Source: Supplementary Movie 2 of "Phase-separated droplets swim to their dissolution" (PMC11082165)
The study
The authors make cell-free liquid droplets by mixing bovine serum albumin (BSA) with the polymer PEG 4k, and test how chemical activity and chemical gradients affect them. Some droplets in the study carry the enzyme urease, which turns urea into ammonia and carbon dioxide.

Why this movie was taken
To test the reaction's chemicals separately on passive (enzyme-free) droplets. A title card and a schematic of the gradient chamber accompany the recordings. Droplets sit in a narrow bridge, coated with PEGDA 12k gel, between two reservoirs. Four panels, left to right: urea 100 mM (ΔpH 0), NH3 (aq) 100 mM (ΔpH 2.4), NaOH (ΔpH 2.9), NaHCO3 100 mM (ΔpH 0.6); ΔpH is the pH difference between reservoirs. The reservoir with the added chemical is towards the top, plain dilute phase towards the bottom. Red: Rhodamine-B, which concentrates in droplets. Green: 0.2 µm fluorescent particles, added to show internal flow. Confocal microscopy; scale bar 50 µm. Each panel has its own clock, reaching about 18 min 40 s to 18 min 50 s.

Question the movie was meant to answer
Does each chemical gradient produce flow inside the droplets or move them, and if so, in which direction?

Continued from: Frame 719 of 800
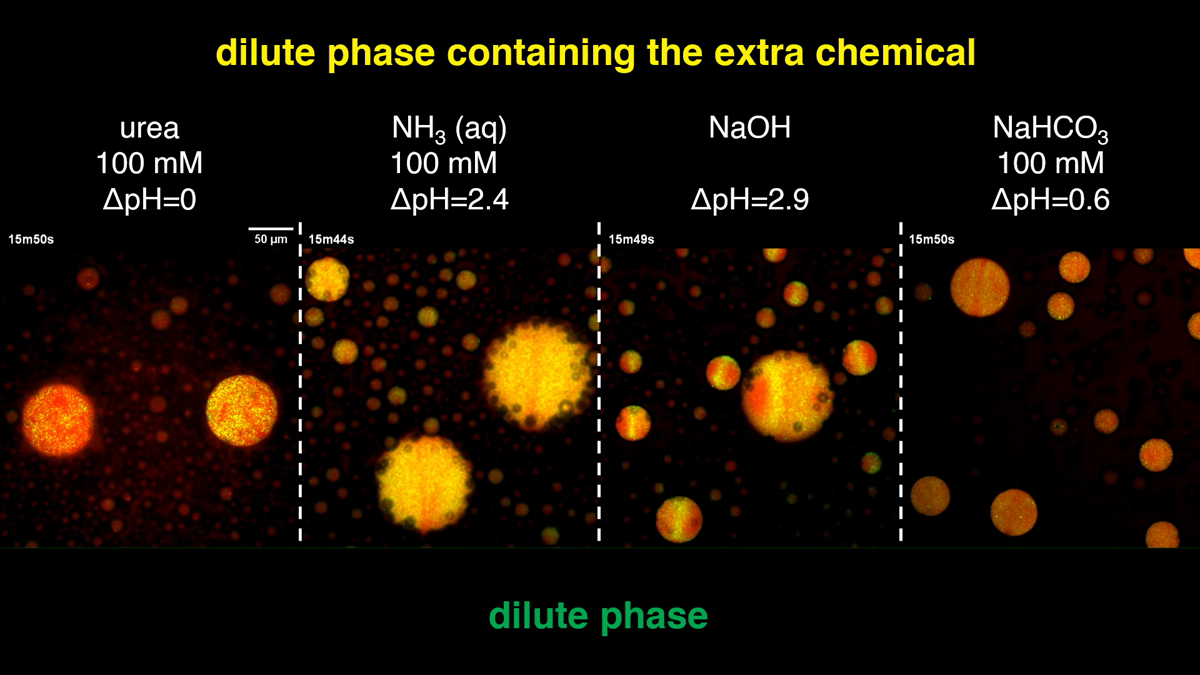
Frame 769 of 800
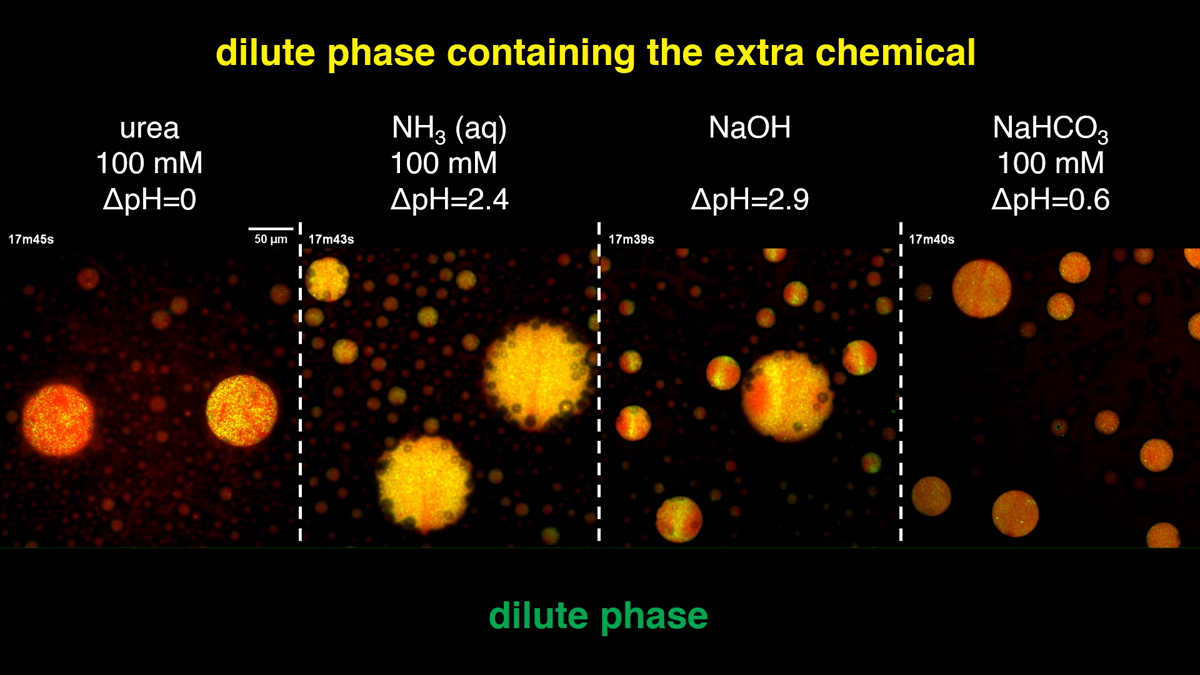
The droplets remain in place and their circulation changes little over these two minutes. In ammonia, core fluid still moves toward the source, at about 0.17 µm/s in the upper large droplet and 0.16 µm/s in the lower. The bead-poor streak persists most clearly near the plain-phase pole, where returning fluid enters the core, so continued supply of bead-poor fluid there would explain why it has not faded away.

The largest bicarbonate droplet circulates the other way: its core moves toward the plain phase at about 0.06 µm/s along thin bead-poor striations, and fluid near the rim returns toward bicarbonate. A smaller neighbour holds brighter beads at its plain-phase edge, where core flow arrives before turning along the interface. Tension is therefore probably higher on the bicarbonate side, the reverse of ammonia. Several bicarbonate droplets shift sideways together, by roughly half a micrometre to two micrometres and across the gradient, which is not swimming along it.

NaOH bands and unequal flanks persist around cores streaming toward the source at about 0.28 µm/s in the large droplet, and urea beads hardly move. Nothing visibly dissolves or fuses.

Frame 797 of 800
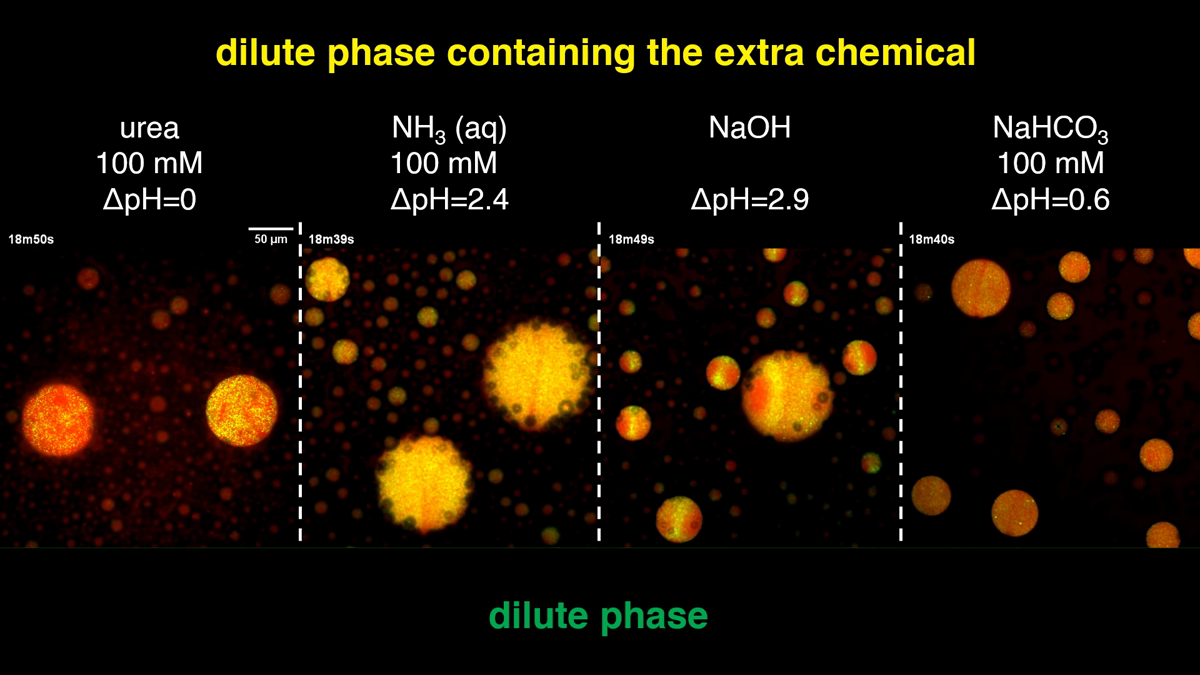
The droplets end the recording still circulating, with no visible migration or fusion in this last minute. Core fluid moves toward the source at about 0.17-0.18 µm/s in the large ammonia droplets and 0.27 µm/s in the large NaOH droplet, but toward the plain phase at about 0.05 µm/s in the largest bicarbonate droplet. Urea cores move at 0.01 µm/s or less, consistent with little interfacial stress from the substrate alone. The ammonia and bicarbonate clocks stop at about 18 min 40 s, so their final stillness is no evidence.

Overall, a gradient alone drives flow in enzyme-free droplets, and its direction depends on the chemical. Ammonia and NaOH probably lower tension on their side, whereas bicarbonate probably raises it; bulk diffusiophoresis could contribute to either. The driving would favour swimming toward ammonia or NaOH and away from bicarbonate, but drag near the gel probably holds the droplets. Over the whole recording smaller NaOH droplets dim in Rhodamine-B and narrow by a few percent; slow protein loss is possible, but dye fading or focus could also contribute. Swimming toward dissolution is not shown here.

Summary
BSA crowded by PEG separates into protein-rich liquid droplets, which concentrate Rhodamine-B and hold beads. A chemical gradient makes these droplets circulate internally without any enzyme, probably through uneven interfacial tension.

The circulation runs throughout the recordings. Core fluid moves toward the source in ammonia, quickening from about 0.13 to 0.18 µm/s in the upper large droplet and 0.08 to 0.17 µm/s in the lower. It also moves toward the source in NaOH, slowing from about 0.36 to 0.27 µm/s in the large droplet. In bicarbonate it moves the opposite way, toward the plain phase, at about 0.05-0.08 µm/s in the largest droplet. In urea it reaches 0.01 µm/s at most. Fluid near the rim returns against the core in NaOH and bicarbonate, and weakly at parts of the rim in ammonia.

Bead patterns follow this flow. NaOH droplets keep bead-rich axial bands with bead-poor flanks near where the flow reverses. In the lower large ammonia droplet a bead-poor streak lengthened from the plain-phase pole, reached essentially pole to pole by about 10 min, then widened and faded while the flow continued.

Large droplets shifted by no more than about two micrometres over almost 19 min, and none visibly dissolved.

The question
The movie answers most of it. Ammonia and NaOH drive core flow toward the source, bicarbonate drives core flow away from it, and urea drives almost none (step through frames 307 to 425 and follow bead texture in the cores). The opposite directions argue against pH alone, since bicarbonate reverses the flow. Earlier work found that alkaline pH lowers the tension of BSA-PEG droplets and that cores flow toward an alkaline source, but also that bulk diffusiophoresis would look similar [PMC8560906], so the driving mechanism is not settled here.

No gradient produced clear migration, although core fluid travelled far enough to cross a droplet; drag near the gel probably holds the droplets. In another movie of this study, with 300 mM ammonia or a sharp NaOH front, passive droplets near the source do move toward it and dissolve, so a stronger gradient appears sufficient.

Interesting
Larger droplets flow faster in the same gradient: in NaOH about 0.34 µm/s at 95 µm across but 0.13 µm/s at 37 µm. The trend is clear in the few droplets measured. Tension stress in a uniform gradient would give speed roughly proportional to size, while bulk diffusiophoresis should rise more steeply, so many droplets at one position in the gradient would separate these.

Bicarbonate reverses the flow. The reversal is clear, its cause a guess: the salt may strengthen condensation and raise tension. Sodium chloride or a pH-matched bicarbonate gradient would test this.

In one urea droplet two dark patches vanished in turn, near 1 min 40 s and 8 min. The losses are clear; fusion with small droplets beneath is likely but unproven, and rapid volumetric imaging would test it.

Smaller NaOH droplets dim in Rhodamine-B by roughly 6-20% and narrow by a few percent. Slow dissolution is possible, but dye fading and focus are not excluded; a labelled BSA and z-stacks would decide.

